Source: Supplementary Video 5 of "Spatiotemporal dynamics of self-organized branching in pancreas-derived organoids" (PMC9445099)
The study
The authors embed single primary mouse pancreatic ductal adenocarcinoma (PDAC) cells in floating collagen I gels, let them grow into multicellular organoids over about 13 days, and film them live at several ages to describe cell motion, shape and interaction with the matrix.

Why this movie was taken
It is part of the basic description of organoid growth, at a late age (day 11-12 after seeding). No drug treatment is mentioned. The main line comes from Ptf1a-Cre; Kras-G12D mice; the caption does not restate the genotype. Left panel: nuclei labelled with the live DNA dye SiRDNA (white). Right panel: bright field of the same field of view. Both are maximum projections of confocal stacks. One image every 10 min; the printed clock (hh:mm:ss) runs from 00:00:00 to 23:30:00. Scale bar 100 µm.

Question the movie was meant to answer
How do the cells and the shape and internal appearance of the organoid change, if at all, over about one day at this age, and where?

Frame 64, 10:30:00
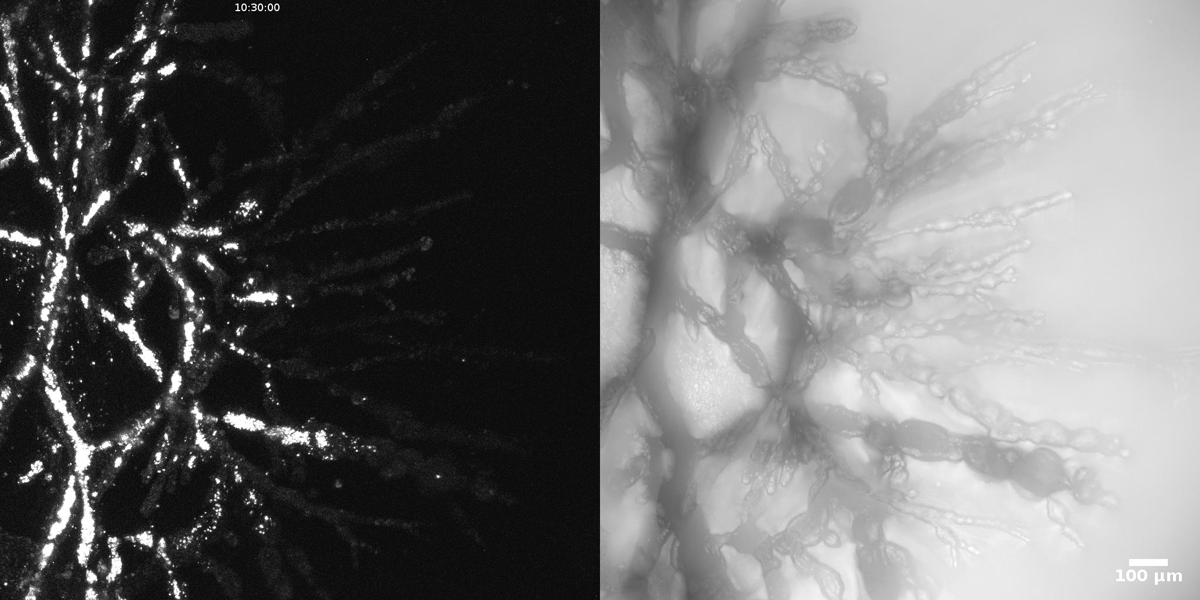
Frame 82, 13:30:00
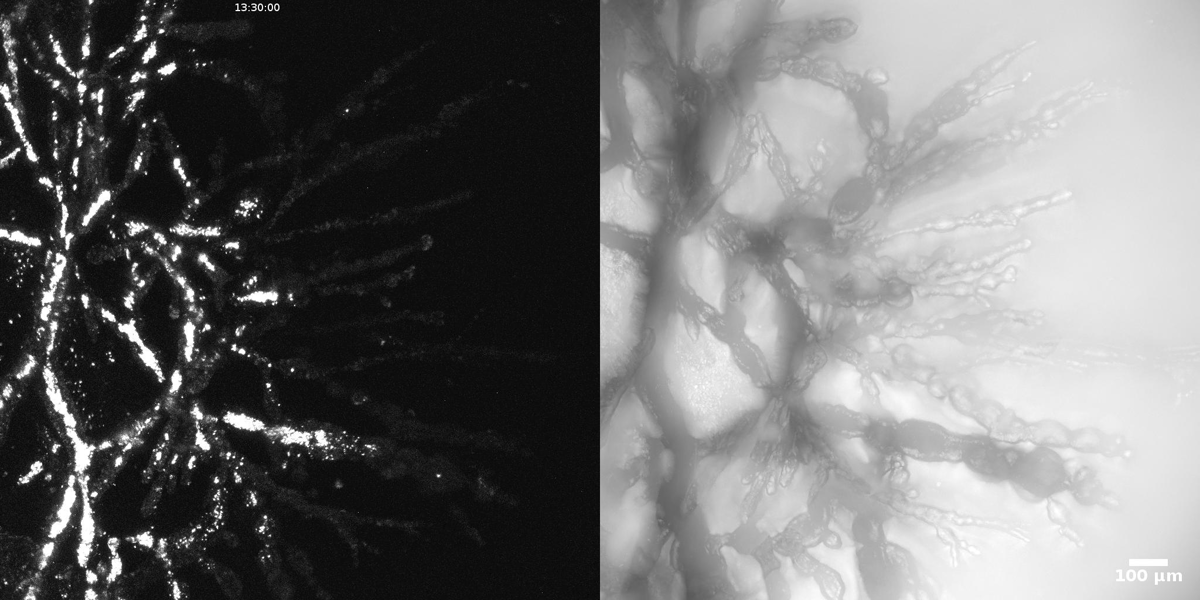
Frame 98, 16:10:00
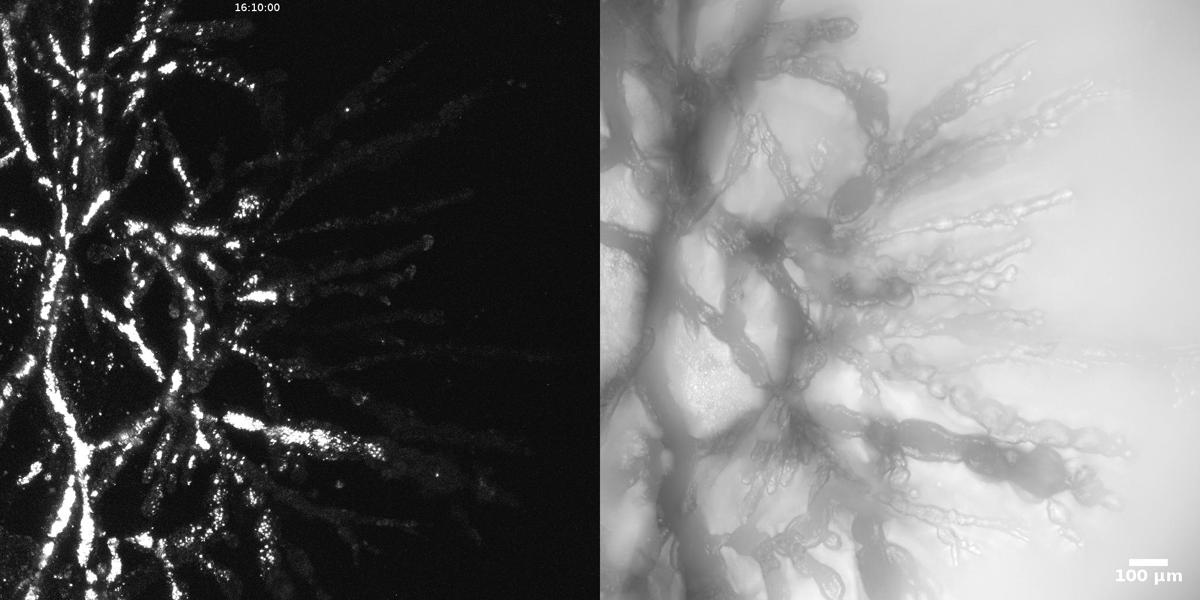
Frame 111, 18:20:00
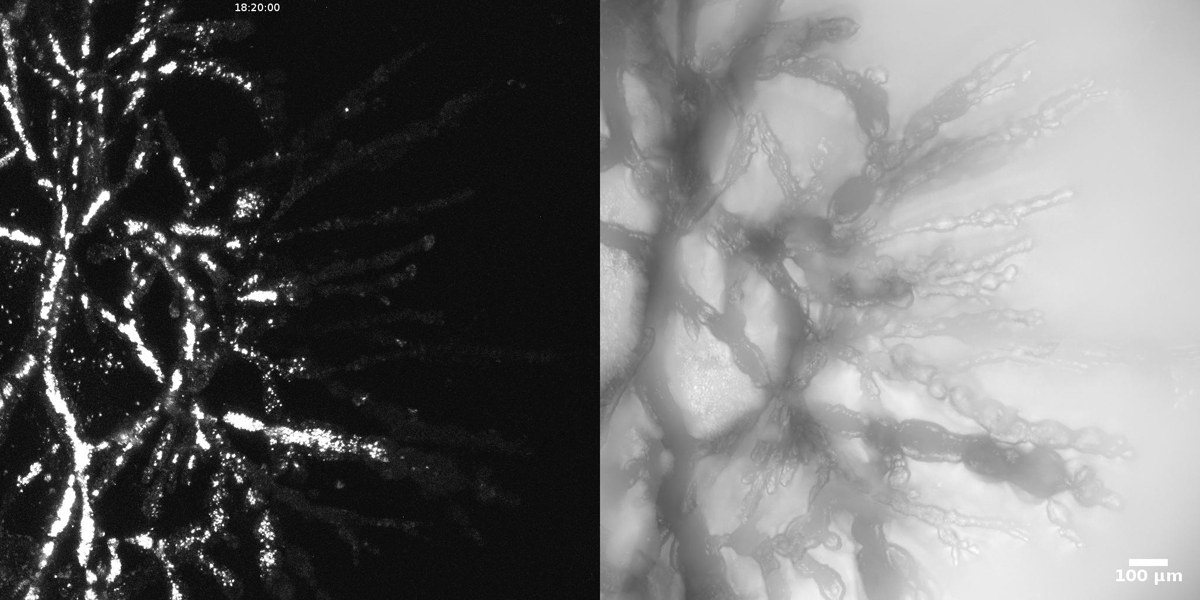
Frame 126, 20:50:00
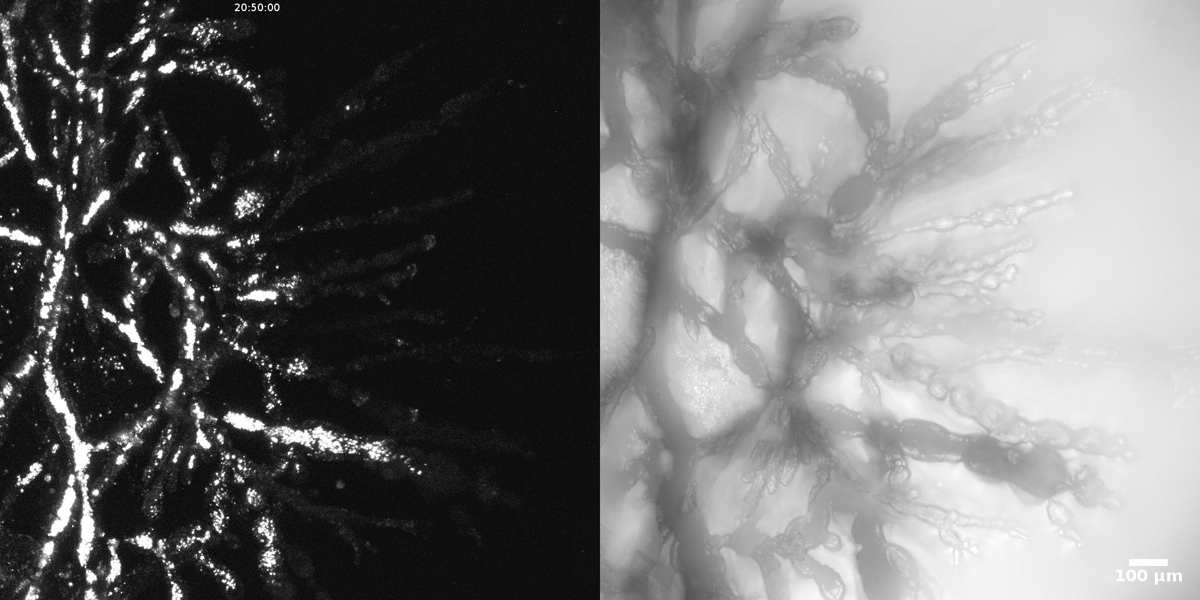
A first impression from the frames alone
Branch beads switch one at a time, as discrete units, to a SiRDNA-bright core. Seen: puncta do not spread as a smooth gradient. A side-branch bead goes from a few specks (about frames 105-111) to a compact central rosette (frames 121-126). The bead just beyond the long-stable bright rod fills later (about frames 117-133). The dense front in the swollen branch halts for hours at a junction, with sparse puncta already ahead of it. Existing clusters stay put, so material is probably not transported. Inference: each bead may act as a semi-isolated compartment, bounded at its constrictions, that crosses a threshold (size, crowding, oxygen, loss of matrix contact or a local death signal) and then commits within a few hours. Central death behind lumens is known in these organoids, but the background describes no bead-by-bead order or pause at constrictions.

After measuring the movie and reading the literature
Tumour branches fill with bright nuclei patchily
In one filmed mouse pancreatic tumour organoid, bright and probably dying nuclei build up along the middle of branches in patches over hours, but only 3-4 of 11 narrow necks lagged behind both sides, and hollowing of these organoids by death of central cells is already published.

What cannot be tested here comes first: the movie has no death marker and is a projection, so cell death and compartment walls are inferred, and all counts come from one organoid.

At day 11-12 these tumour organoids turn from solid branches into hollow ducts. Seen directly, dim swellings gain clusters of bright nuclei along their middle: 14 of 14 segments chosen because they fill, against none of three dim controls and a constant old rod. The clusters hardly move in 7 of 7 regions, so they mostly arise where they are seen. Drift and two faulty frames do not explain this.

The first reader saw each bead as a unit that switches on. That is too strong. The rise takes 3 to 19 hours, about 8 hours in the middle case; only 5 of 14 take under 6 hours, three of them cut off by the end of the movie. Three of 14 show a clear completed S-shaped rise, and two are clearly better described by a ramp.

Filling is nevertheless patchy. In the swollen branch the dense region holds still for about 12 hours and then appears beyond a neck. A fixed-width strip confirms that a short stretch at this neck is skipped, but wider stretches away from any neck are skipped too. Across three branches, 3-4 of 11 necks fill later than both sides. Two lower-branch necks do so at every setting, where other positions rarely do (0-4%), which speaks for the reader. Most necks do not, and elsewhere ordinary positions pass the test in 4-27% of cases. Pooled onset shows no link to local width once width bias is removed. A weak, branch-specific effect remains possible, and thinner necks holding fewer central cells would also give it.

The best explanation is cavitation, the death in place of central cells. Filled swellings darken in bright field, although two bulbs without bright nuclei darken as well. The source paper shows Caspase-3 in a branch core and bright cores in swellings (Fig. 2a). Dye loading may add to the signal: younger movies brighten overall, while median tissue in this one is flat.

The nearest paper opened, from 2024 in the same organoids, shows dark lumens and in-place caspase events in core and branches. None of the five main figures plots the order of filling. What is left as new is only the late filling of a few necks. A 3D caspase movie of several organoids would decide it.

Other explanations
1. Semi-isolated beads bounded by necks that commit within hours (first reader): about 12%. For: 2 of 5 lower-branch necks robustly late in a fixed strip while non-neck positions there are late in only 0-4%; whole-width r -0.54 in that branch. Against: most necks (7-8 of 11) are not late; no pooled centre-strip correlation; non-neck stretches are skipped too; rises mostly exceed 6 h. Threshold (size, oxygen, contact): untested.
2. Geometry: a neck holds fewer central cells, so looks late. About equal to 1 for the three late necks; cannot be separated without 3D.
3. Dye loading or efflux loss as main cause: 15%. For: S3 and S4 and (upper percentiles) S12 brighten with time; dim signal around beads rises. Against: median tissue flat at 33-34 in this movie, distal branch 15 to 14, signal focal.
4. Luminal transport of dead cells: 3% as the cause of filling. Described in the 2024 paper; here drift is at most about 2 µm/h. Lateral arrival between frames in z is not excluded.
5. SiR-Hoechst toxicity altering timing: untested here; warning in PMC5962532.

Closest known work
PMC11269295 (opened, passages), same system: dark microlumens; branch core progressively darkens; caspase-3 reporter shows in-place death of central cells in core and branches, hundreds per day; clear and dark lumens can coexist in one branch. Same: in-place central events, multiple sites, darkening. Differs: caspase reporter rather than SiRDNA; no neck-by-neck timing in the passages read. Left as new: only the order relative to necks, which is weak here.
PMC9445099 (source, opened).
PMC12366776 (opened): lumen nucleation sites in droplet-grown organoids; no death order in passages read.
PMC5962532 (opened): dye toxicity.
PMC12238380 (not opened, abstract): lumen nucleation and fusion in epithelial organoids.

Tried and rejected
First kymograph lines missed the beads, redrawn. Sigmoid against ramp: no consistent winner. Whole-width neck correlation (p=0.017 only at the highest of three thresholds) not trusted because it depends on width; centre-strip version null. My earlier statement that the neck effect vanishes was too strong: the direct test leaves 3-4 of 11 late necks. Leap-frog at the 144 px neck survived the fixed strip (lower and curved branches failed in that script and were tested). Transport of puncta rejected as the main cause. Brightness-width correlation (rho 0.47, 0.14, 0.52) is partly geometric and not read as a diameter threshold.

